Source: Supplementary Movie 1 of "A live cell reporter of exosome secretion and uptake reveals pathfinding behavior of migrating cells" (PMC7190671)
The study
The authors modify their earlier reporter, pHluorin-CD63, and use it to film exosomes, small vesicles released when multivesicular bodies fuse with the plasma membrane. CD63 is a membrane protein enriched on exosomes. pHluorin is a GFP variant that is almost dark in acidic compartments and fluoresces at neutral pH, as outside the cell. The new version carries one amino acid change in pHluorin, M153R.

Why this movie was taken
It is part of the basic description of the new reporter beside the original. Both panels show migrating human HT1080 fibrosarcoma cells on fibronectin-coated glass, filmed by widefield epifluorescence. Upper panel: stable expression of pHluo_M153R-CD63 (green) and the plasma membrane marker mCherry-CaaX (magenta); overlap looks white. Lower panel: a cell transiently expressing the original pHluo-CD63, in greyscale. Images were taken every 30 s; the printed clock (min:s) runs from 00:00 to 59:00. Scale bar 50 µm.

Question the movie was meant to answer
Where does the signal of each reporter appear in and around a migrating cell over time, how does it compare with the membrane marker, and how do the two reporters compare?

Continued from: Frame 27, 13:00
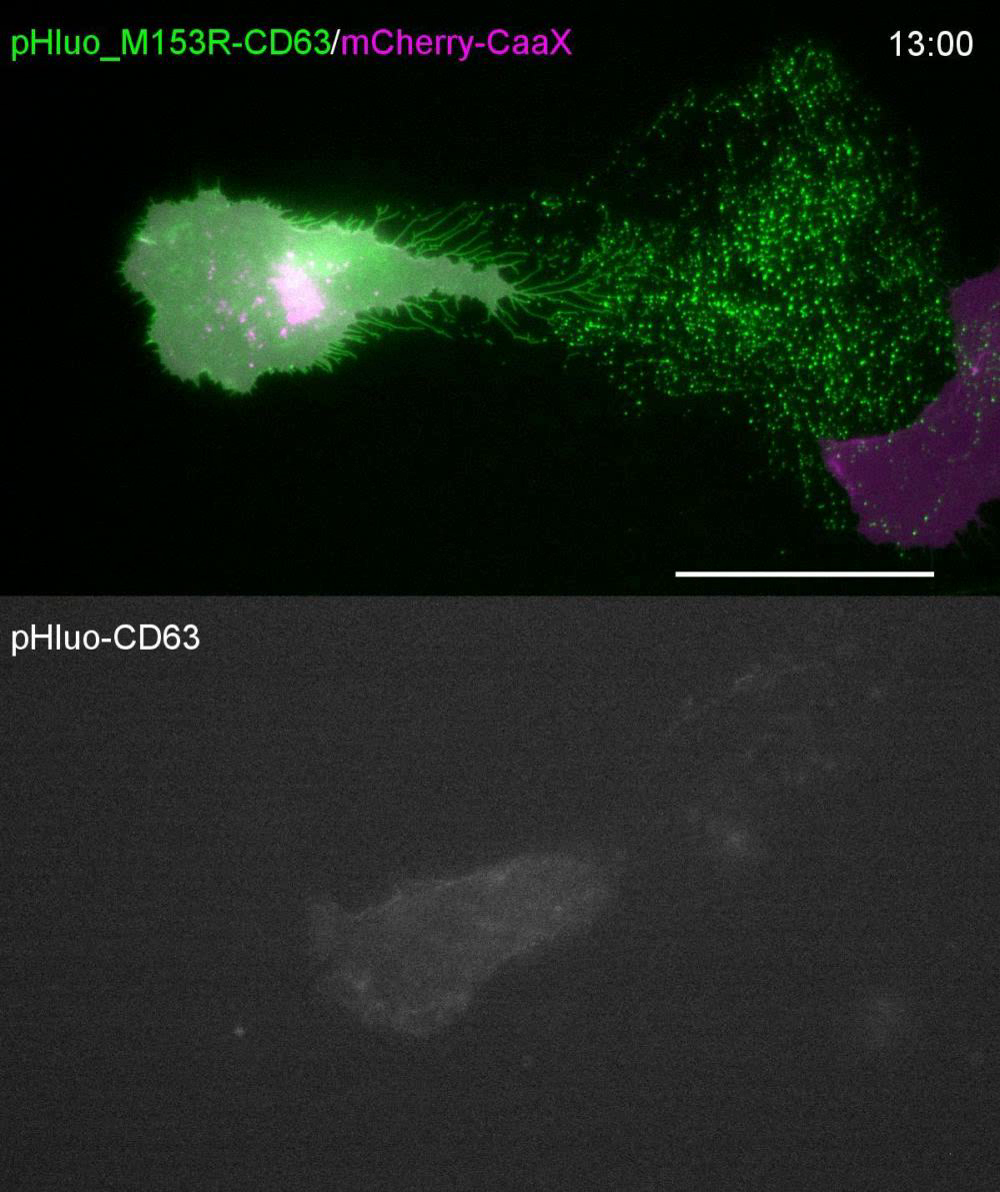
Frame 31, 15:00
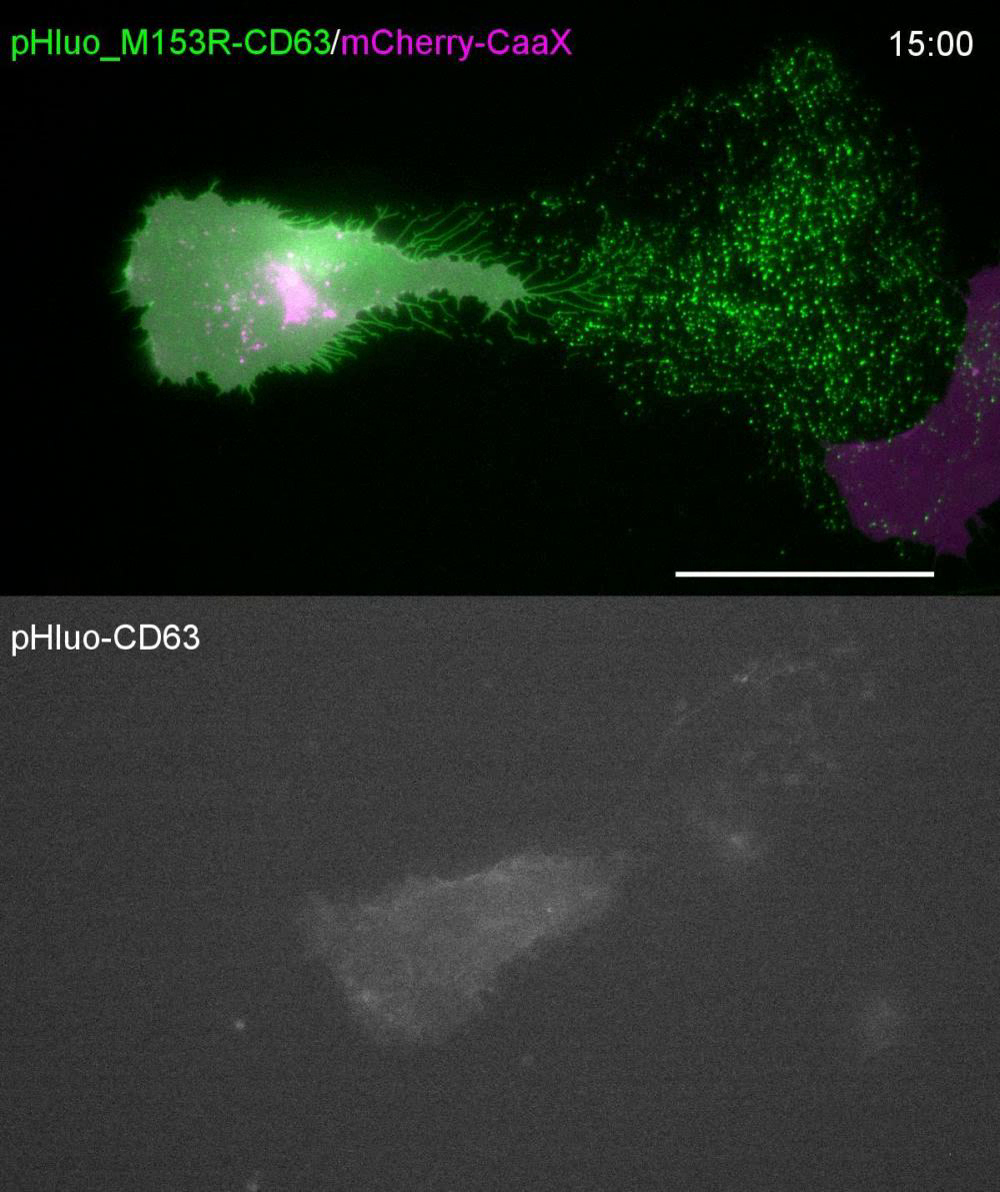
The pHluo_M153R-CD63 cell is consolidating its front rather than travelling. Its most forward lobe stalls, while the notches on either side fill in by a few micrometres and leave a straighter lamella, probably as actin assembly catches up there. The last CD63 streaks behind this edge persist weakly to 14:30 and are hard to find by 15:00, again leaving no puncta. The tail broadens and reaches about 2 µm back among its CD63-rich fibres. Membrane probably respreads along these adhesive tethers, so the shortening I noted at 08:30 was not the start of steady release. Below the tail, one fibre draws back from the bright CD63 dot at its end by 13:30 and leaves it on the glass, so puncta can be shed from fibre tips. mCherry-rich compartments keep shuffling, including a small group behind the central cluster, and stay pHluorin-poor.

The neighbour pulls back its upper edge by 3–4 µm, reversing its spread toward the trail, and extends its lower margin; the nearby CD63 puncta hold still.

The original-reporter cell becomes more wedge-shaped, with a wider front and narrower rear. A curved fibre and dots behind it stand out better, but the background brightens too, so they show no new deposition.

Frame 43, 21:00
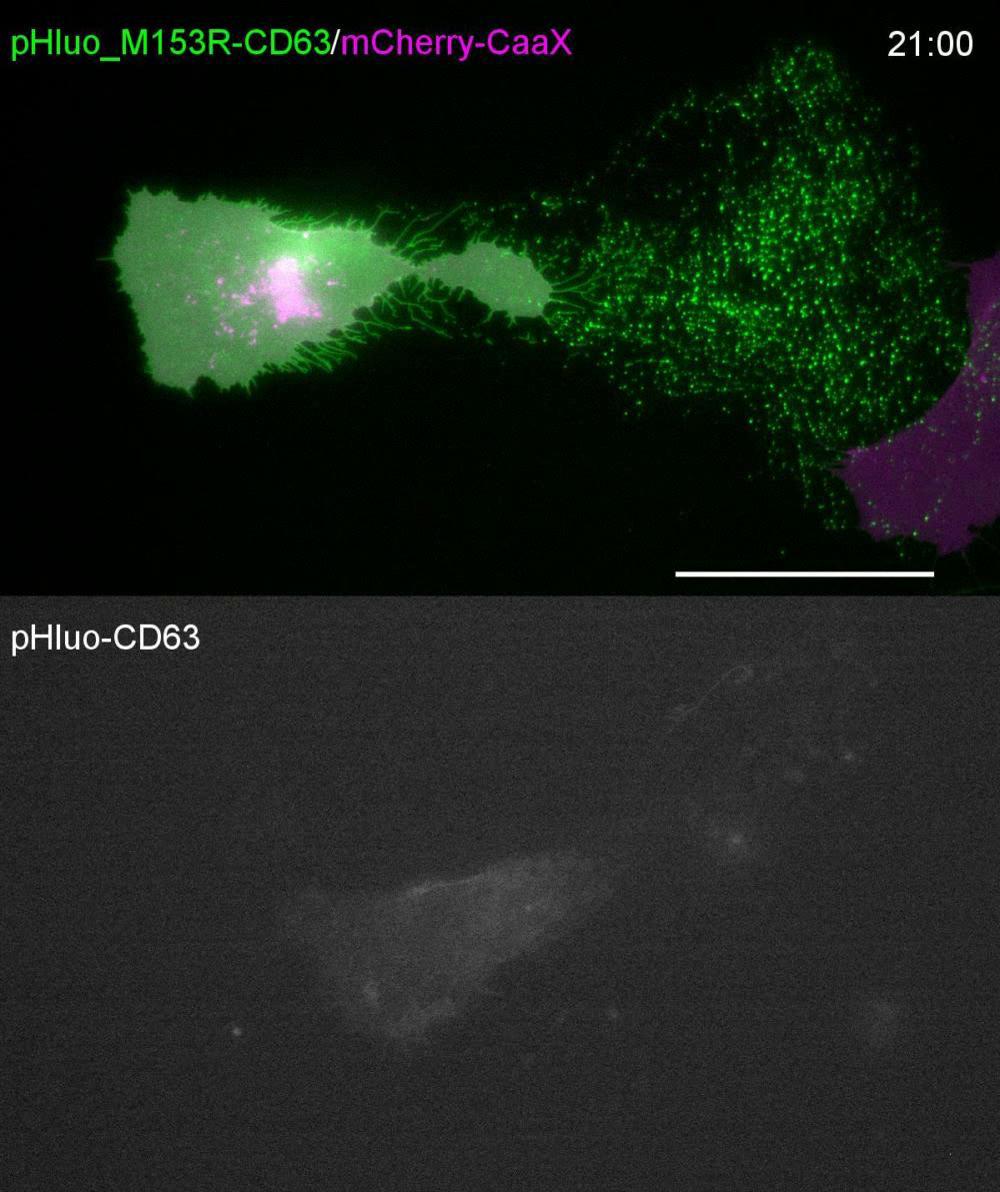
The pHluo_M153R-CD63 cell is now pulling at both ends. Its tail respreads into a rounded lobe that advances about 4 µm onto the CD63 fibres and deposits behind it, while the neck joining it to the body thins to a few micrometres. The lobe builds gradually from about 16:00, and the neck is obvious by 18:00. This strengthens my reading of 15:00: actin protrusion with new adhesion probably supports the rear while contraction draws in the neck. The lobe carries both markers, so it is cell membrane, not deposited vesicles.

Retraction fibres beside the neck begin to break. By 18:00 a lower-flank fibre has parted from the cell, leaving its outer piece on the glass; at 18:30–19:00 upper-flank fibres recoil, leaving small clusters of CD63 dots where their outer ends had been. Some dots were already visible on those fibres, so they may be trapped vesicles, migrasome-like swellings or fibre remnants. The front gains about 2 µm and straightens after a brief ruffle at its lower corner.

The neighbour's lower margin withdraws up to 3–4 µm from the trail, leaving the puncta in place.

The original-reporter cell extends its forward corner several micrometres, and its upper margin brightens into a line, probably a fold or ruffle. Its overall dimming again includes the background.

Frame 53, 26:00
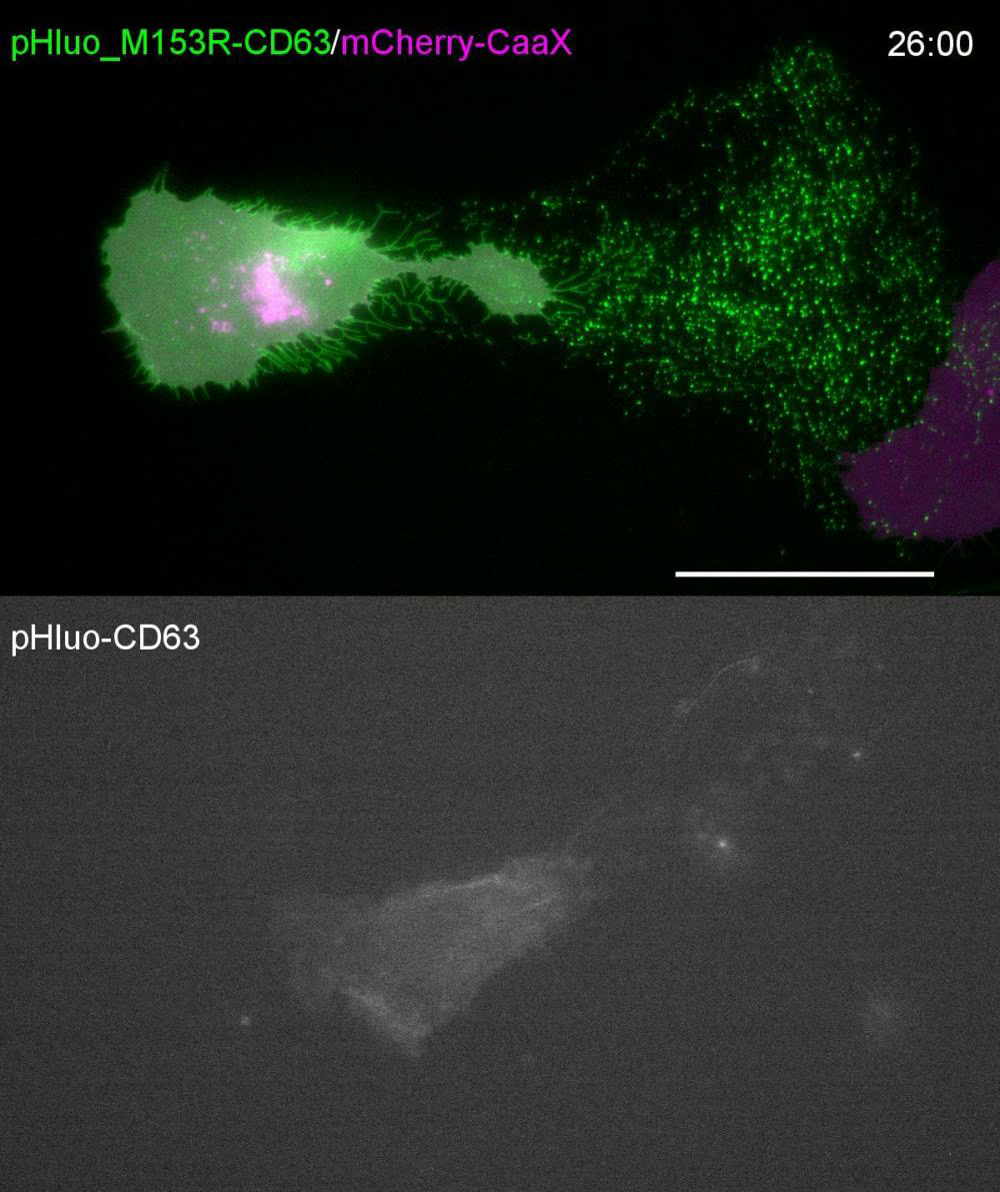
The pHluo_M153R-CD63 cell now begins to carry its body forward while its rear tip stays anchored. The front gains about 2 µm and rounds out, with spikes growing at one corner, probably actin bundles, and the mCherry-rich cluster moves forward about 3 µm. The body's rear draws in, so the pinch becomes a longer, thin neck by about 24:30, and the tail lobe narrows on its body-facing side. The spreading I described at 21:00 has therefore stopped, and contraction probably now outweighs it. As membrane withdraws from the neck, branched CD63-rich fibres are left attached to the glass. Older flank fibres snap: at 21:30 a lower one parts and at 22:00 the longest upper one does, each inner piece recoiling with a bright bead while dots remain along or at the tip of the old outer part. Tension therefore both draws fibres out and breaks them, turning cell-attached membrane into isolated puncta.

The neighbour respreads about 5 µm into the trail and pulls in its lower margin, covering puncta without visibly clearing them.

The original-reporter cell shows a brighter ridge along its lower front, probably a ruffle. Several isolated dots around it shift in different directions, so they are less firmly held than the other trail's puncta.

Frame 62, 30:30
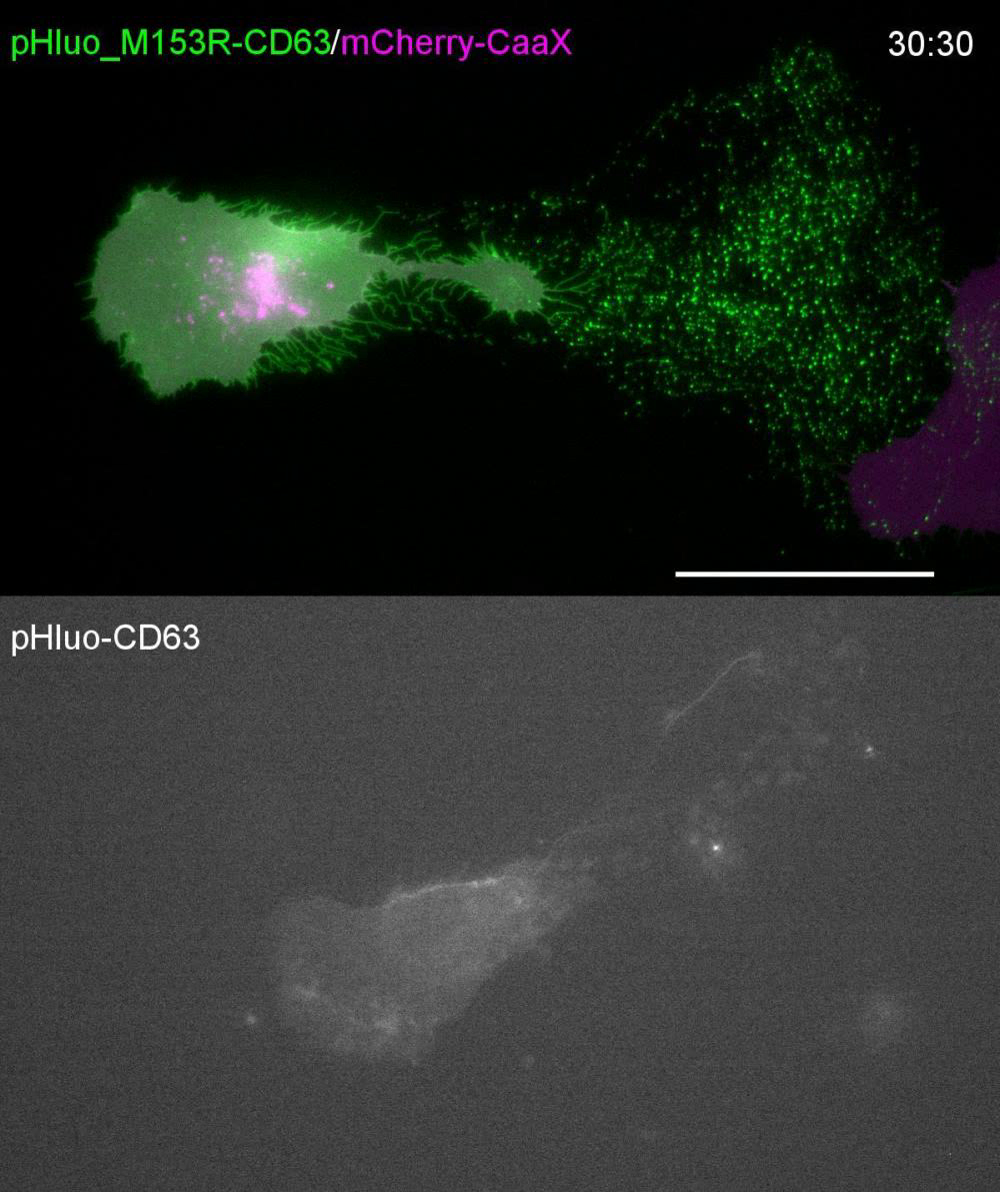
The pHluo_M153R-CD63 cell keeps moving its body away from an anchored tail that is now shrinking. The front gains about 2–3 µm, and the spikes at its corner give way to a smoother margin, probably as branched actin fills in around them. The body's rear draws forward, the neck lengthens, and the tail lobe narrows while its tip pulls in by 1–2 µm. Contraction therefore seems to be drawing membrane from the lobe, though its adhesions still hold. Longer branched CD63-rich fibres are left along the flanks and around the lobe. Most persist, but by 28:30 an upper-flank fibre has lost its inner part, stranding a short rod and dots on the glass. The mCherry-rich cluster loosens and stays pHluorin-poor.

The neighbour extends its top corner about 3 µm into the trail while the edge below it withdraws by up to 4–5 µm, and the uncovered puncta keep their pattern.

In the original-reporter cell, the lower ridge disperses by about 28:00, as a ruffle would, and another forms there by 29:00; the front corner becomes rounder. A thin line sharpens along its upper margin, probably a membrane fold. The fibre behind it straightens again, probably under tension or because it is only loosely attached.

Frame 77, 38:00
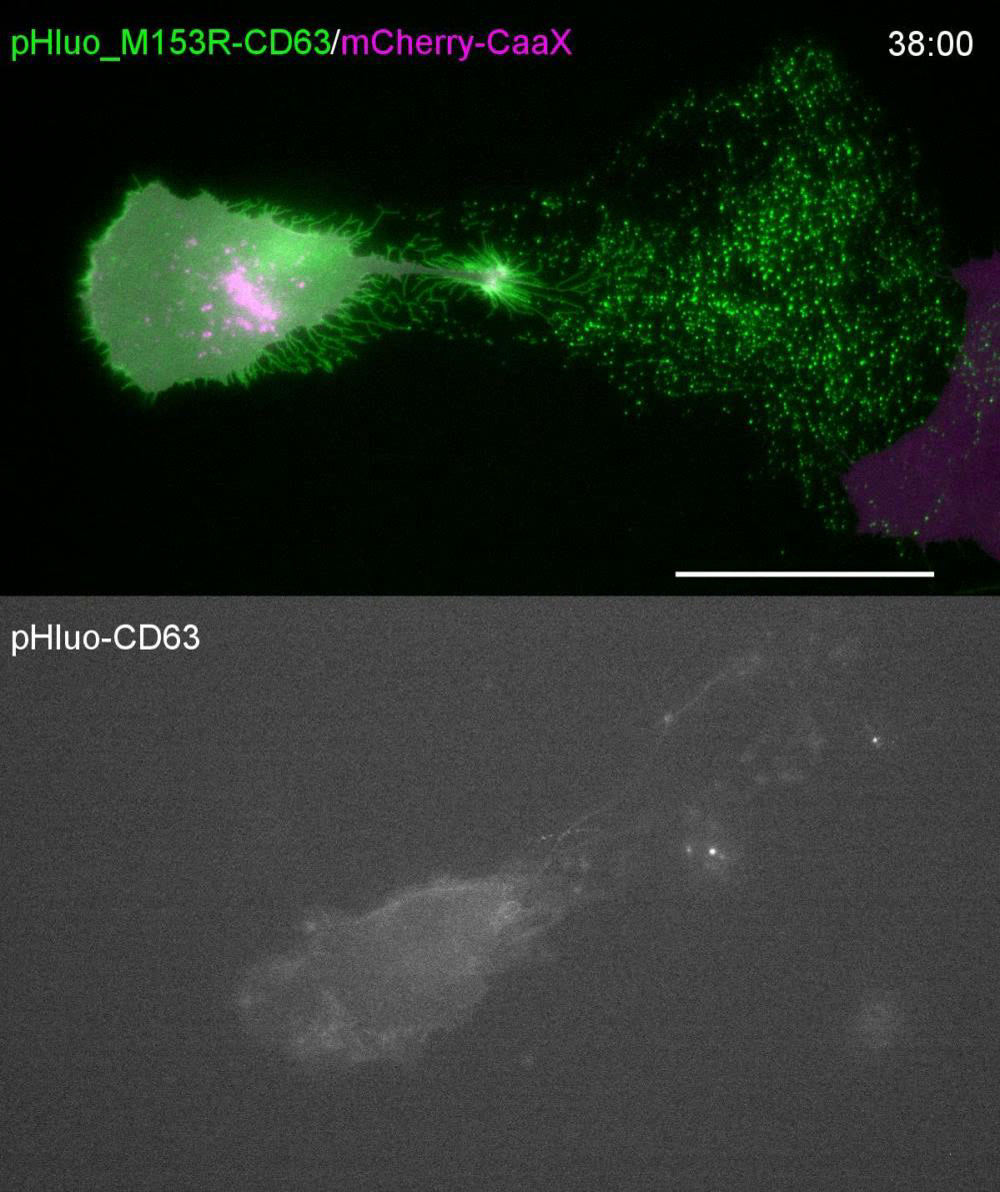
The pHluo_M153R-CD63 cell now collapses its tail lobe, though the rear is not yet free. The lobe narrows until about 34:00, then contracts into a compact knot by 35:30 and tightens further as its rear edge pulls in about 5 µm. Probably actomyosin tension has finally overcome its peripheral adhesions. The knot brightens in both markers, which fits membrane piling up and thickening better than a burst of exosome release. CD63-rich fibres are left radiating from it where the lobe had been spread, still joined to it, and a thin neck still tethers it. Farther along the lower flank, older fibre branches become rows and clusters of separate dots by about 35:00, so deposition continues by fibre break-up away from the knot. The front gains only about 2 µm, while the mCherry-rich cluster moves forward and compacts.

The neighbour withdraws its upper edge several micrometres, leaving the puncta in place.

The original-reporter cell is now the faster one: its front extends about 7 µm, reaching the dot that lay ahead. Its bright upper line fades to a weaker band without vanishing, as a partly unfolding ridge would, and a thin beaded fibre becomes visible behind its rear, probably a stretched retraction fibre.

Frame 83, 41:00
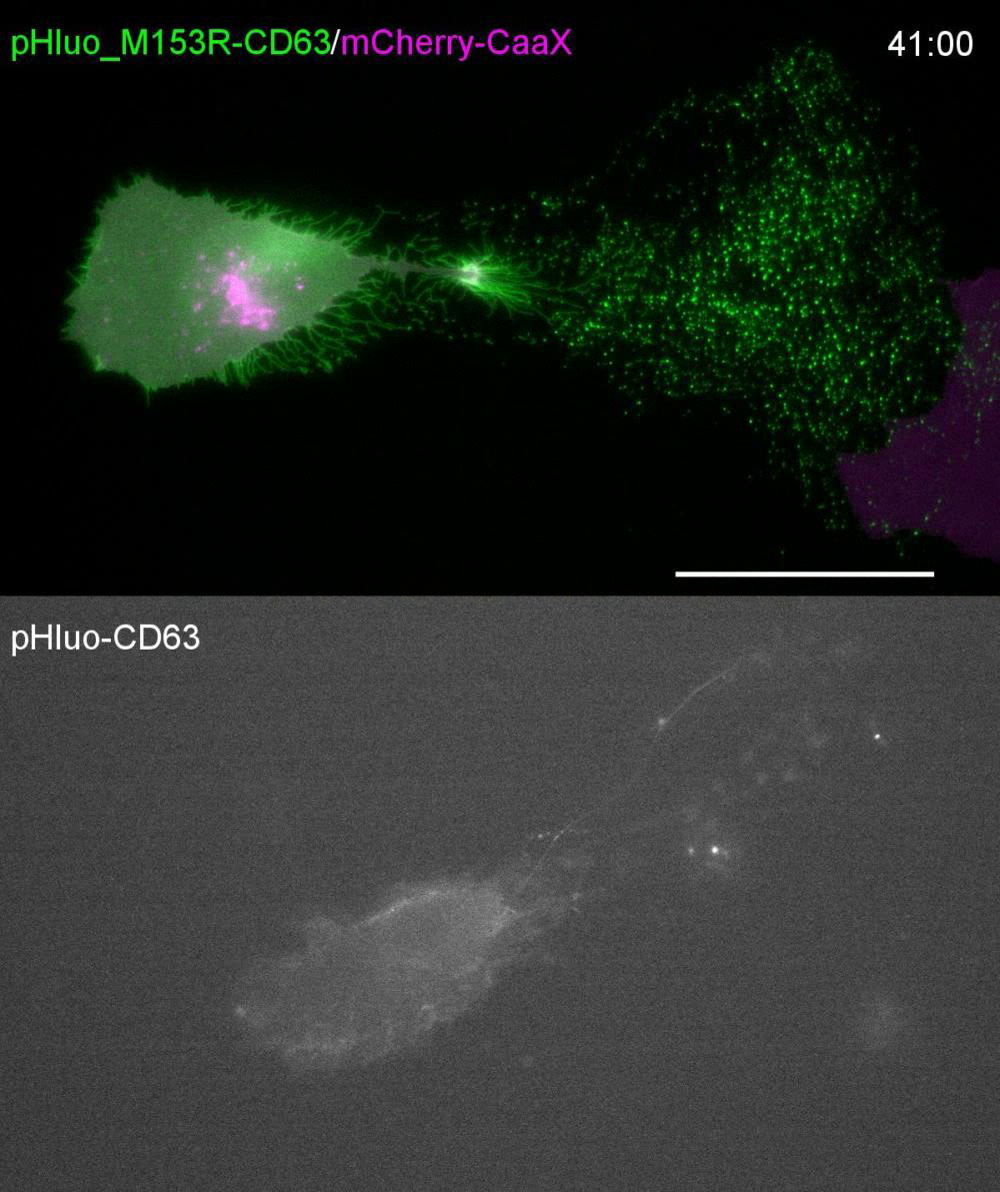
The pHluo_M153R-CD63 cell is now dragging its tail forward as well as pushing its front. The compact knot slides steadily about 4 µm toward the body without snapping, and the neck shortens and becomes uneven. This suggests that tension is peeling its adhesions away gradually. Behind the knot, CD63-rich fibres lengthen into a swept-back fan, with outer parts still held to the glass, supporting the view that retraction draws membrane into fibres. On the lower flank another fibre branch breaks into dots by about 40:00, so older fibres are being lost as new ones form. The knot remains bright in both markers as it moves, so it is cell membrane rather than a deposited exosome patch. The front becomes more angular and gains 2–4 µm, while the mCherry-rich cluster barely moves.

The neighbour withdraws its top edge about 3 µm but spreads a ledge a few micrometres over the trail lower down; the trail puncta stay put.

The original-reporter cell's forward advance stalls. The line along its upper margin sharpens again, probably a fold, while the distant fibre behind it bows, suggesting less tension or loose attachment.

